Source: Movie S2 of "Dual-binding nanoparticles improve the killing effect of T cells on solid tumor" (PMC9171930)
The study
The authors attach magnetic nanoparticles to mouse CD8+ T cells for adoptive cell therapy of solid tumours. The particles are iron oxide carrying hyaluronic acid (a ligand of CD44) and PEG-maleimide, which reacts with sulfhydryl groups on the T cell surface. They test how the modified cells (DBMN-T) behave in magnetic fields, in culture and in mice.

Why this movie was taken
It belongs to the in vitro tests of magnetic responsiveness. Live DBMN-T in culture medium in a dish are filmed through a microscope while the position of an external magnet is changed. The image looks like plain transmitted light, with no fluorescent marker; single panel. The magnet is not identified in the frames, and the times and directions of its changes are not given. No unmodified control cells are mentioned for this movie. Frame interval, playback speed and scale are not stated; there is no clock or scale bar, and many frames are repeats.

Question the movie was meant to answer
Does changing the magnet's position affect the orientation or movement of the nanoparticle-carrying T cells, and if so how?

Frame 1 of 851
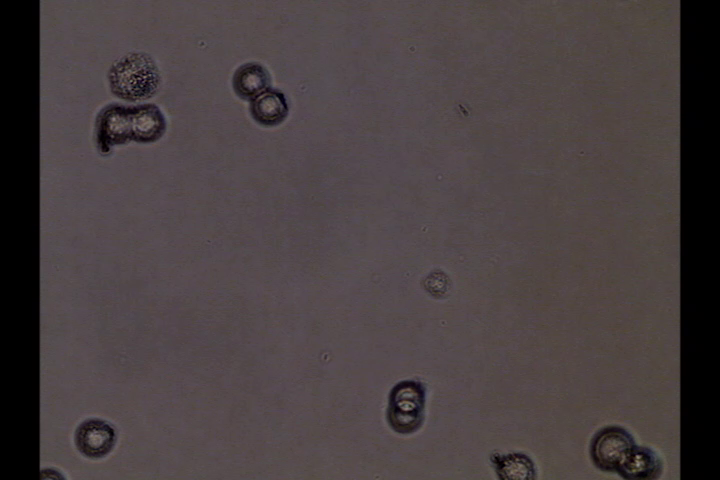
These are mouse CD8+ T cells carrying iron oxide particles, held to the surface by maleimide bonds to membrane thiols and by hyaluronic acid binding CD44. T cells normally crawl by polarising their actin cortex on an adhesive substrate, but in plain medium they tend to stay round and move little by themselves, so an outside force should stand out. A magnet can act on the particle load in two ways: a field gradient pulls the cell along, while a change in field direction can turn a cell whose load is lopsided or forms an elongated clump. The experiment probes whether the bound particles pass either effect on to the whole cell.

At the start, most cells are smooth, round and refractile, consistent with intact membranes, and several sit in pairs, through adhesion, recent division or particle bridging. Dark material projects from one side of the left-hand doublet, caps one cell of the neighbouring pair and clings to a cell at the lower edge; these are probably particle aggregates, and their off-centre position would make rotation easy to see. The large granular cell above the doublet and the small faint body mid-field look unhealthy, perhaps dying. A single frame cannot show whether anything is already moving, or where the magnet lies.

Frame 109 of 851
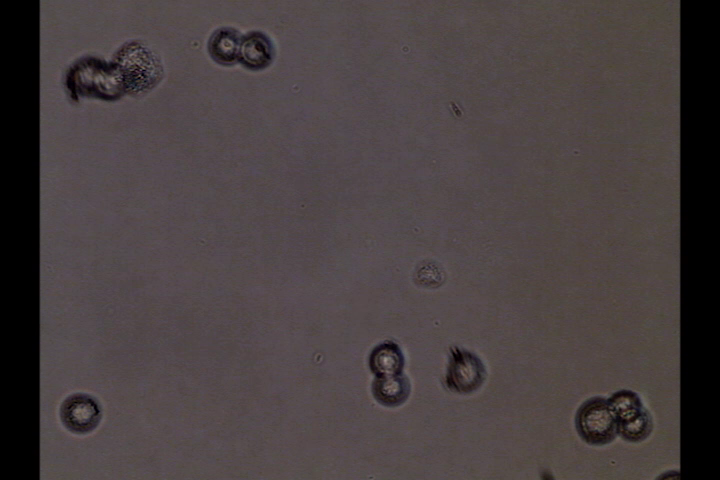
The magnet's gradient is probably already towing the cells: they drift in a shared direction, up and slightly left. Fixed specks make one small sideways jump with everything else, a stage shift, and otherwise stay put, which argues against bulk flow. Speed differs between cells. The cell bristling with dark spikes travels farthest, about three times as far as the round cell at lower left, and the faint body barely moves, as expected if pull scales with bound iron oxide against viscous drag. Out-of-focus dark rods, probably free particle chains, race past along their own long axes. A short dark speck that keeps its place, probably another chain, lies parallel to them and to the spikes, so all may be marking the field direction.

Turning accompanies the towing. The upper pair swings from steeply diagonal to nearly level, and the middle pair's cells separate in projection, probably as it tips flatter. The speck keeps its angle meanwhile, so these cells are more likely settling into a steady field than following a moving one. The left doublet slides up against the granular cell, which lags, so contact may add torque there. The lower-right pair now shows three cells. No cell visibly polarises, so crawling is unlikely.

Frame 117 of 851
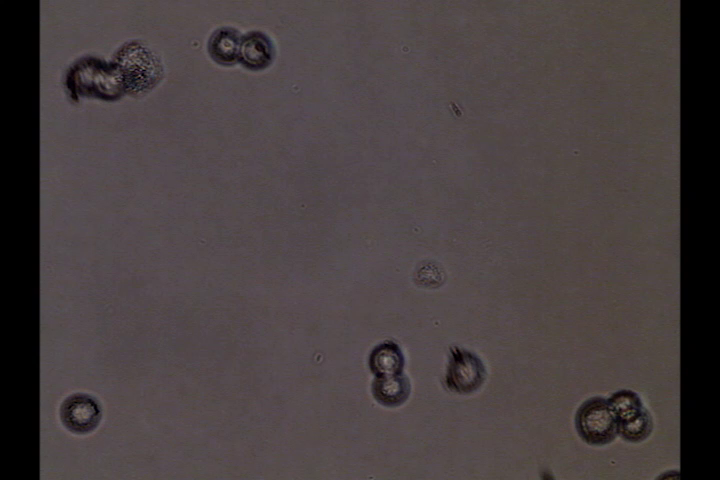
The cells, their particle spikes and the pairs hold exactly the same position and orientation over these eight frames because a single image is being repeated. The smallest specks are frozen too, whereas free particles would keep jittering by Brownian motion even with the magnet withdrawn. The stillness therefore says nothing about the force on the cells, and it is not a pause in the towing.

At this scale viscous drag overwhelms inertia, so a towed T cell would stop almost at once if the gradient vanished; testing that would need a fresh image. The dark tip at the lower edge is frozen with everything else, and could be a free particle chain or a spike carried by a cell still outside the field.

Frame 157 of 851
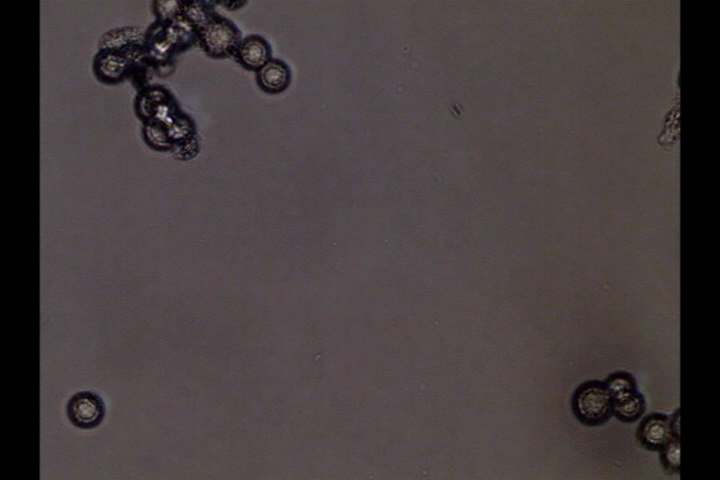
The cells are still being towed up and slightly left, and those with the most visible particle load go fastest. A new pair races in from the lower edge with a dark spike leading; this spike was the dark tip at that edge before. The spiked single cell also travels far, while the bare-looking middle pair creeps and the granular cell stays almost still, letting the left doublet pull ahead and tilt. Leading spikes suggest that the bound aggregate takes the magnetic force and drags the cell behind it.

The scene then jumps to a branching cluster of cells at upper left, while the middle cells are gone. Fixed specks remain in place, so this is probably the same field after missing time. Magnetised loads attracting one another, or particle bridges, could hold such a cluster together, but its assembly was not seen. The lone cell and the triplet have barely shifted, probably because they are lightly loaded or stuck to the dish.

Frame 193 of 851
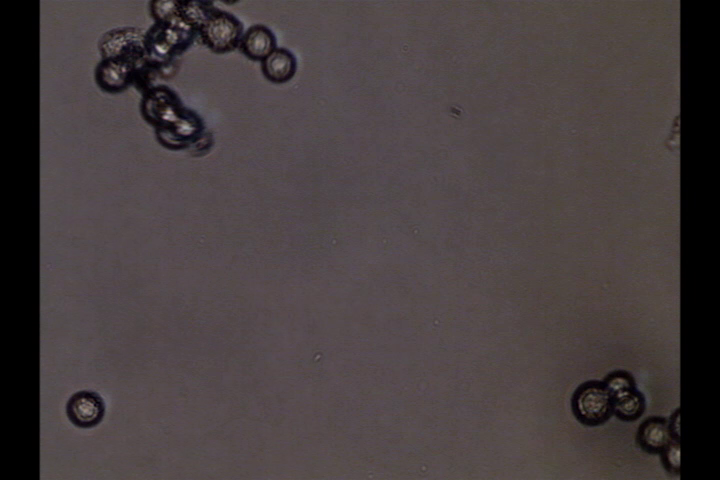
The branching cluster now turns almost as one body, most likely because the field direction has shifted and put torque on its bound particles. It is truly at rest through the first half of the interval, then swings a few degrees counterclockwise: the right chain lifts, the left cell drops and the lower arm moves rightward. The short dark speck in open medium, probably a free particle chain, also holds and then turns counterclockwise, by about 25 degrees, without leaving its place. Such a speck works as a compass, so it gives independent support for a change of field direction. The cluster's opposite shifts place the pivot near its dark core, as torque would, whereas simple towing would carry every part the same way.

The lone round cell spins too: its internal texture turns about 15 degrees counterclockwise while its position hardly changes. A single cell can therefore carry enough iron oxide to be turned, and it is not firmly stuck. The triplet and the pair below it barely respond. Contacts in the cluster hold, so its cells are mechanically linked, by adhesion or particle bridges. The lower arm also changes profile and its granular end blurs, so it probably rolls or tips out of the focal plane.

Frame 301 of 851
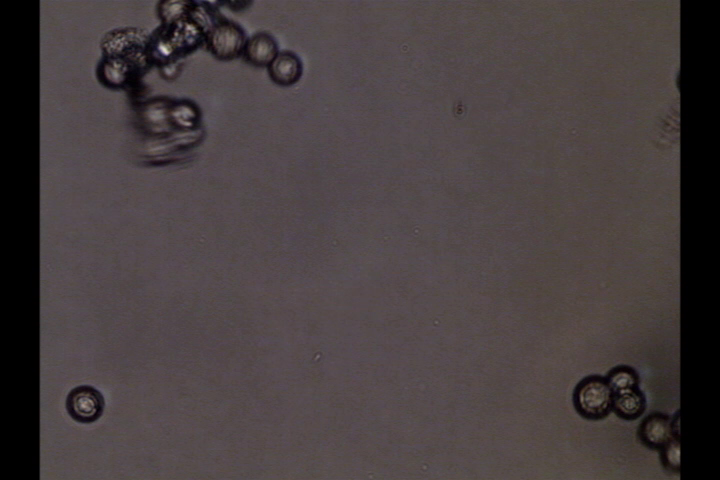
The field direction probably swings widely here, and the cluster answers mainly by rolling its lower arm. The compass-like speck first turns further counterclockwise to lie level, looking shorter as if tipping out of the plane, then swings clockwise by about 105 degrees, partly returns, and starts clockwise again. While it swings, the arm rolls about its long axis: cells that overlapped spread into three bodies plus the granular one. A field tilting through the vertical would explain both the short speck and a roll with little in-plane turning. The lone cell's texture follows weakly, losing its earlier 15-degree turn and ending slightly clockwise.

After a near standstill, the arm swings fast enough to smear. The smear is short near its dark neck and widest at the free end, which sweeps leftward, so the arm pivots about that neck. The neck is probably a flexible particle bridge, so the cluster's parts can turn separately. The right chain, after rising, dips only slightly. The granular body at the right edge smears at the same time, suggesting a shared cause. The lone cell and triplet creep slightly upward past fixed specks, so a weak gradient pull probably acts on them too.

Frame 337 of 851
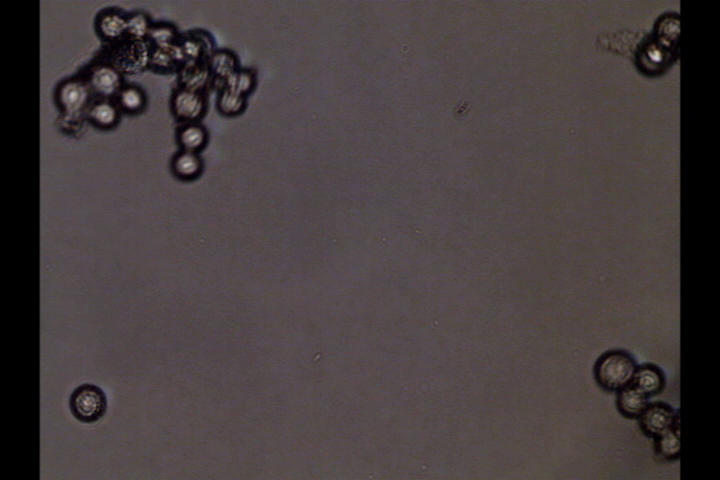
The field direction is probably rotating clockwise, and separate bodies turn with it, each about its own position. The compass-like speck turns nearly 40 degrees in place. The branching cluster's right chain swings from pointing outward to hanging straight down, about 65 degrees, its smear widest at the tip and shrinking as the swing slows. The core tilts the same way, its left end rising as its right falls, and the lower arm, which started first, swings leftward. That lag fits flexible bridges passing magnetic torque between cells against viscous drag. The turn also brings another short arm into view.

The lone round cell spins about 50 degrees clockwise, read from its internal texture, while hardly shifting. A single cell is thus turned by the field without help from neighbours, so its load must be uneven or elongated enough to feel torque. At the right edge, the granular body swings around the cells beside it while that group moves upward, so a gradient may be pulling too. The triplet turns some 45 degrees and presses against the pair below, so it responds more than I had thought. Broad flow would not spin each body in place. Most cells end sharp and still attached.

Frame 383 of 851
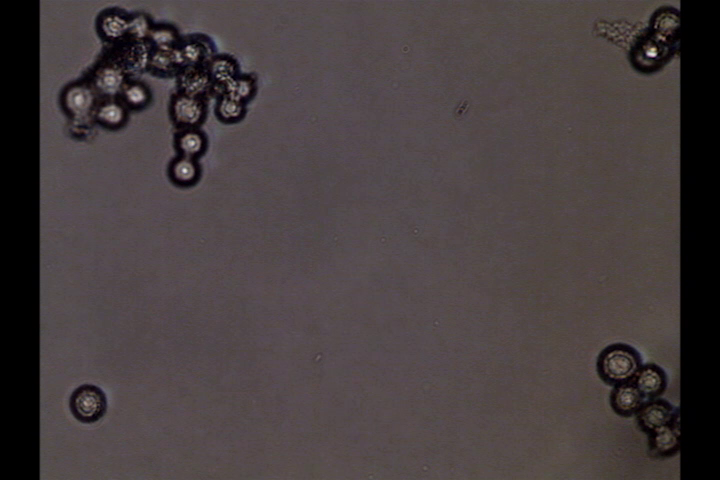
The cell groups finish the clockwise turn, pause, and then begin to ease back, probably because the field direction has stopped and started to reverse. At first the right chain, still smeared, edges a little further clockwise and shifts about a sixth of a cell width away from the core. The triplet turns slightly clockwise and moves upward with its attached neighbours, and the pair at the upper right edge drifts up and slightly left, so a weak gradient pull probably persists.

The motion then dwindles and changes sign. The chain's hanging end creeps back a few degrees at most, the lower arm swings back counterclockwise about its neck, and the compass-like speck turns about 7 degrees the same way. The speck's turn makes an early response to a reversing field more likely than elastic recoil of the bridges. The lone cell stays put, its earlier clockwise spin easing back only slightly if at all. All visible contacts hold. The last few frames repeat one image and add nothing.

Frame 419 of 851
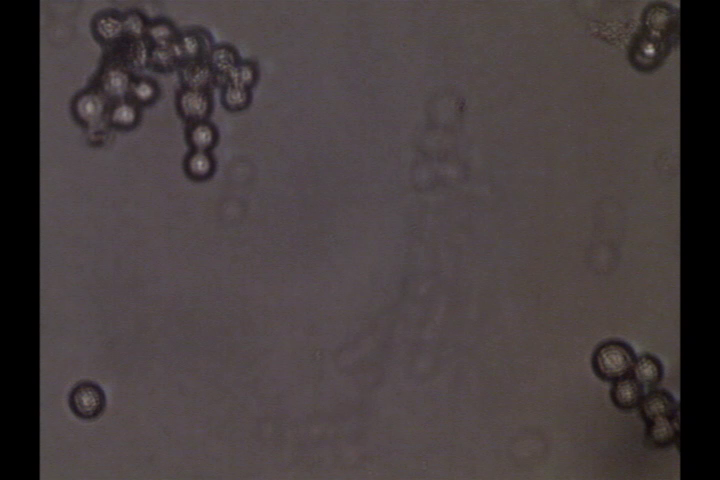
The field is probably turning back, because the branching cluster now rotates counterclockwise, reversing the earlier swing. The right chain's hanging end moves toward the field centre and slightly up by about 6 degrees, the lower arm shifts the same way, and the topmost cell moves slightly opposite, so the pivot lies within the upper cluster. A smeared swing comes first and a smaller one follows. The compass-like speck turns about 10 degrees in the same direction, supporting a field change over elastic recoil. The lone cell spins by no more than about 5 degrees.

The gradient probably persists: the triplet and its neighbours rise again, turning slightly counterclockwise, and the upper-right pair drifts up and left. Contacts hold.

The faint cells and chains that then appear among the groups are probably not arrivals: every original cell loses contrast simultaneously, suggesting a dissolve into another recording. They could instead be out-of-focus cells, so their alignment is not yet evidence.

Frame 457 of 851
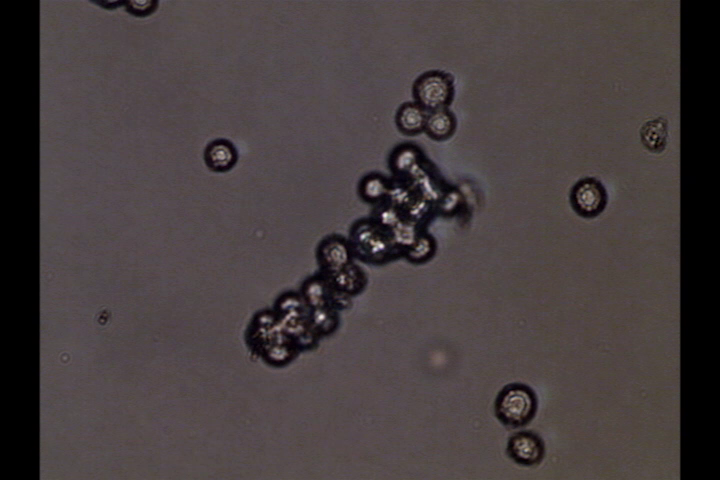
The bound particles now appear to hold many T cells in one elongated aggregate, a dense block joined by a narrow neck to a tapering arm. The earlier groups are gone and the faint ones stay, which settles the dissolve into another recording. In other magnetic suspensions, loaded bodies chain end to end along the field, so this shape may mark the field axis. Its assembly is not shown, however, and adhesion or particle bridges could also produce it.

Towing down the field probably acts in the first moments. Background specks jump up and slightly left, most simply a stage shift, but the single cells and the lower pair jump only about two thirds as far, and the smeared aggregate hardly at all. Relative to the specks, then, the cells move down by about a quarter of a cell width and the aggregate by about a whole one, as expected if pull rises with load. The blended images make this less certain. After that the aggregate keeps its diagonal, its block turning by no more than about two degrees; the arm's contacts hold and the single cells stay still. A two-lobed dark speck, probably a small particle clump, also keeps its angle, so the field direction has probably stopped changing.

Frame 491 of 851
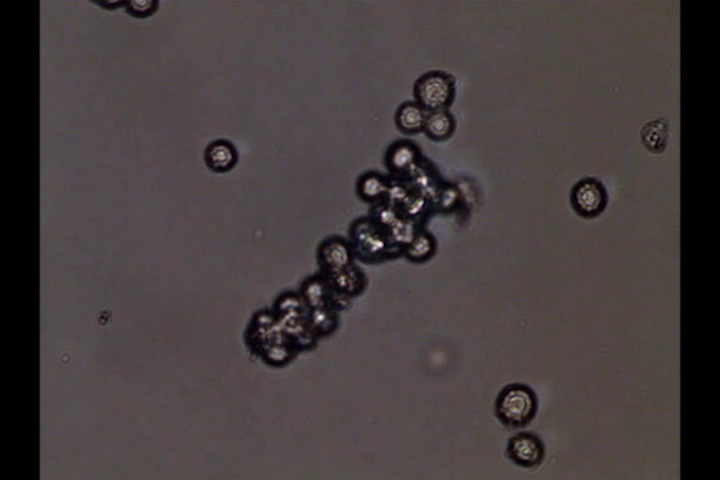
The upper block of the aggregate is creeping counterclockwise about its neck while the tapering arm stays put, so the neck again seems to act as a flexible joint. The block's topmost cell shifts left and slightly up, and its right side edges up and inward, while the cells near the neck barely move; this amounts to only two or three degrees. A slow roll out of the plane could add to the shift.

The small inward shift of the block's right-hand edge in the last interval was probably the start of this turn rather than a separate roll. Because the creep is gradual, these are not all repeated images. Weak magnetic torque on the block's particles, resisted by the neck and viscous drag, could drive it, but elastic settling of the cell contacts is also possible. The single cells and the lower pair stay still, arguing against flow or stage motion. The aggregate's overall diagonal persists, so no large change in field direction is evident.

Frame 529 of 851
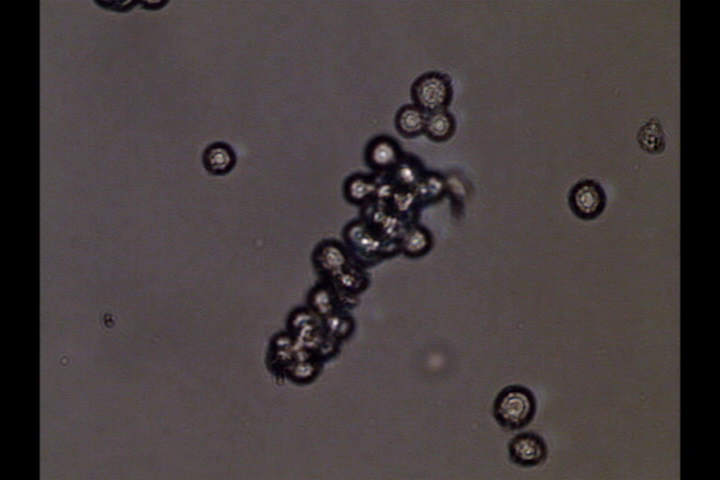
The whole aggregate is now turning counterclockwise, most likely because the field direction is changing and its bound particles are following. The two-lobed speck in open medium, a compass free of any cell, turns about 40 degrees the same way in place. Within the aggregate, the topmost cell shifts sideways while the free end of the arm sweeps the opposite way, and the neck stays almost in place, as torque about a central pivot predicts. Arm and block each turn only about 10–14 degrees, so they lag far behind the speck, probably through greater drag. The arm moves first, smeared most at its tip, and the block gains most later. Contacts hold.

Separate bodies turn too: a pair at the upper edge, the lower pair by a few degrees, and a single pointed granular cell by more than 10 degrees about its own position. A shared field explains this better than contact forces within the aggregate. The two round single cells keep their internal texture at the same angle, so they are not spinning and probably carry too little iron oxide, or carry it too evenly. Short dark filaments, probably particle chains, now project from the arm's tip.

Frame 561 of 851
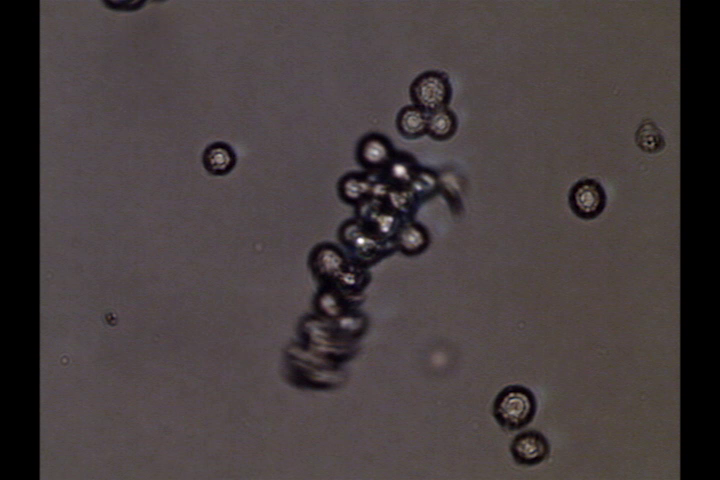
The aggregate's arm is now swinging counterclockwise ahead of the block, as expected if the field direction has shifted again and the arm's bound particles follow it faster than the bulkier block. The compass-like speck turns about 25 degrees the same way, after a near-standstill shared by every body. The arm's free end then sweeps toward the lower pair, smeared most at the tip and hardly at all near the neck, while its axis turns about 10 degrees. The block turns only about 3 degrees and its topmost cell shifts the opposite way. The aggregate is therefore bending at a flexible joint, probably a particle bridge, with greater drag or dish contact slowing the block. Contacts appear to hold, though the smear obscures the tip.

The lower pair and the triplet each turn counterclockwise by only a few degrees, but the single granular cell near the edge turns about 20 degrees about its own position, almost keeping up with the speck. Small bodies can thus follow the field closely if they carry enough iron. The round lone cells neither move nor spin, which argues against broad flow. The swing's endpoint is not yet seen, because the last frames repeat one image.

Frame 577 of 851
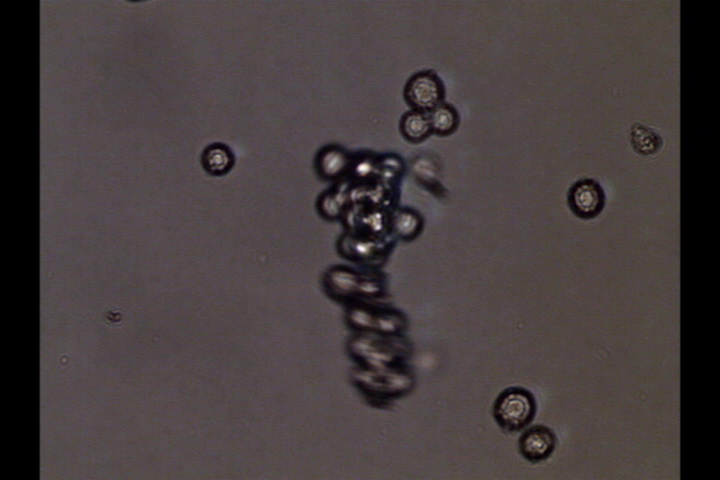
The aggregate is now turning counterclockwise almost as one body, most likely because the field direction is still swinging and torque on its bound particles has overcome the block's lag. Block and arm rotate by roughly 26 and 33 degrees: the topmost cell swings left while the free end sweeps right, leaving the neck region near the pivot. The speck turns about 32 degrees meanwhile, so the large bodies match its pace without yet making up their earlier delay. The bend seen earlier was therefore probably a transient viscous lag, which weakens my suggestion that dish contact holds the block back. The arm stays smeared, so the turn is probably unfinished.

The single granular cell rotates nearly 30 degrees, and the triplet and the lower pair roughly 17 and 14 degrees, each about its own position, while the round lone cells neither shift nor spin. This again favours shared field torque over flow. The out-of-focus filament and cell beside the block follow the turn too, although a visible gap opens next to them. They may remain linked by a bridge outside the focal plane, or may have detached and be aligning independently.

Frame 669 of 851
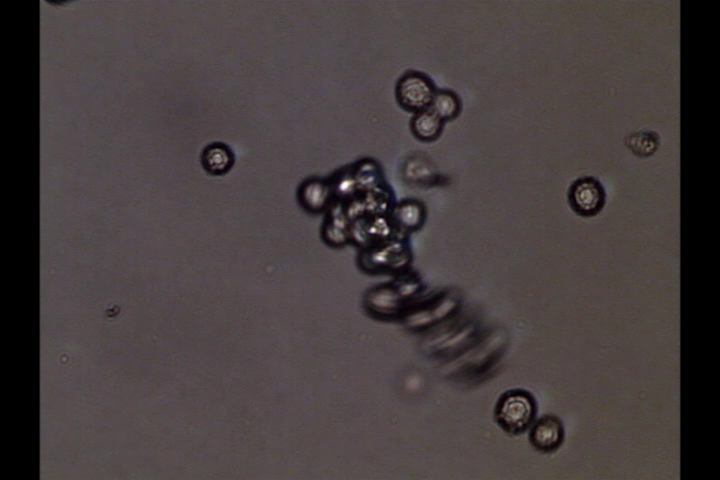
The field direction is probably being changed in steps, and the aggregate shows both its delay and its response. First the field seems to rest: the compass-like speck and the single granular cell stop turning. The block nevertheless gains about 20 more degrees and the arm about 5, slowing and sharpening, as expected of a bulky body catching up with a turn already made. Then the speck turns nearly 40 degrees, and the arm whips round about 30, smeared most at its tip, while the block turns less than 10 and the neck bends. This repeated lead and catch-up supports a flexible joint with viscous lag. The neck itself swings rightward, so the pivot now lies within the block.

The triplet turns about 30 degrees, the lower pair about 25, and the cell with the filament swings its filament nearly level, all the same way. Such shared rotation of separate bodies favours field torque over flow, as the round lone cells neither move nor spin. The filament-bearing cell stays separated from the block, so it probably aligns independently. Cell contacts hold, but the turn is unfinished.

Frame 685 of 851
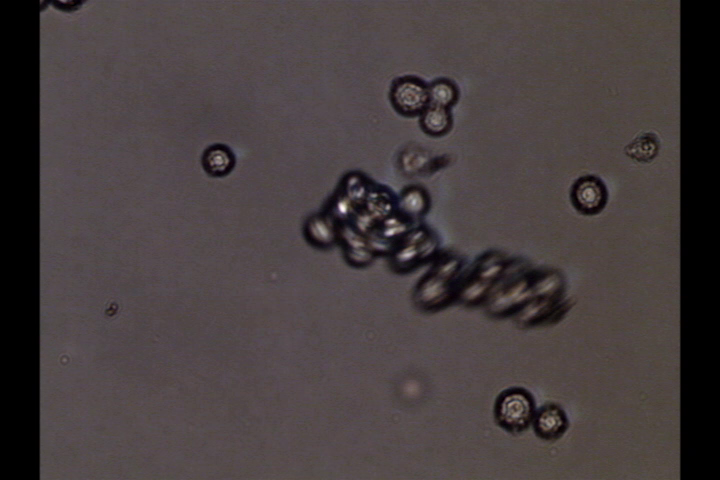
The aggregate is still turning counterclockwise and slowing, probably as its bound particles close in on a shifted field direction and magnetic torque falls. The compass-like speck turns about 22 degrees and then nearly stops. The arm sweeps roughly 25 degrees and the block about 20 in the same move; then the arm almost halts while the block gains some 10 more, straightening the bend at the neck. This catch-up again fits a flexible neck with viscous lag, and the pivot stays within the block. The arm's smear shrinks until separate cells reappear, still attached.

The triplet turns nearly 30 degrees, the single granular cell about 25, and the lower pair about 15 the same way, while the round lone cell at left neither shifts nor spins, as shared field torque predicts. The filament-bearing cell moves slightly upward and its filament tilts past level, but it does not orbit with the block, supporting independent alignment. That filament and those at the arm's tip now point further counterclockwise than the arm, so the arm may still trail the field.

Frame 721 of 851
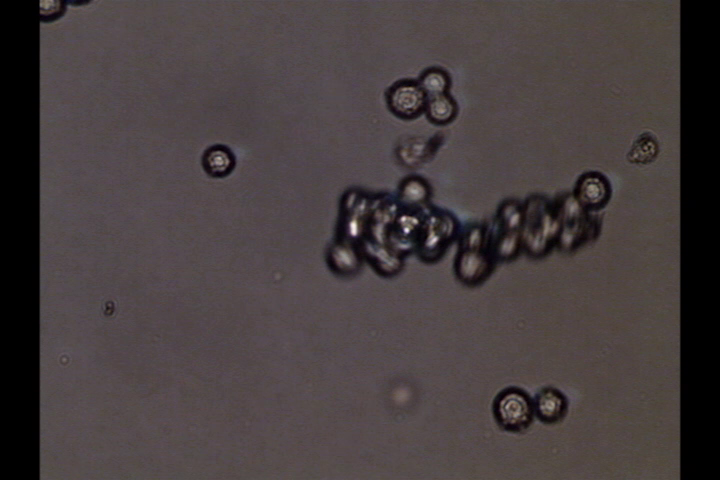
The aggregate swings counterclockwise through level, most likely because its bound particles first finish following one change in field direction and then meet another. The compass-like speck at first barely turns while block and arm edge round and sharpen; it then swings about 25 degrees, and both parts make a larger, smeared swing with it. In total the block gains just under 30 degrees and the arm slightly more, pivoting within the block while contacts hold.

The triplet, the lower pair and the filament all turn the same way by roughly 25–30 degrees, and the granular cell by about 20. The direction and timing shared by bodies of such different size are strong evidence for a common field direction. Their similar angles here do not mean that drag is unimportant, since these bodies have turned by different amounts over the whole sequence. The filament still points further round than the arm, so the aggregate probably still trails.

The arm's tip now meets a round lone cell, which shifts slightly, perhaps pushed or magnetically drawn; overlap in projection could also mimic contact.

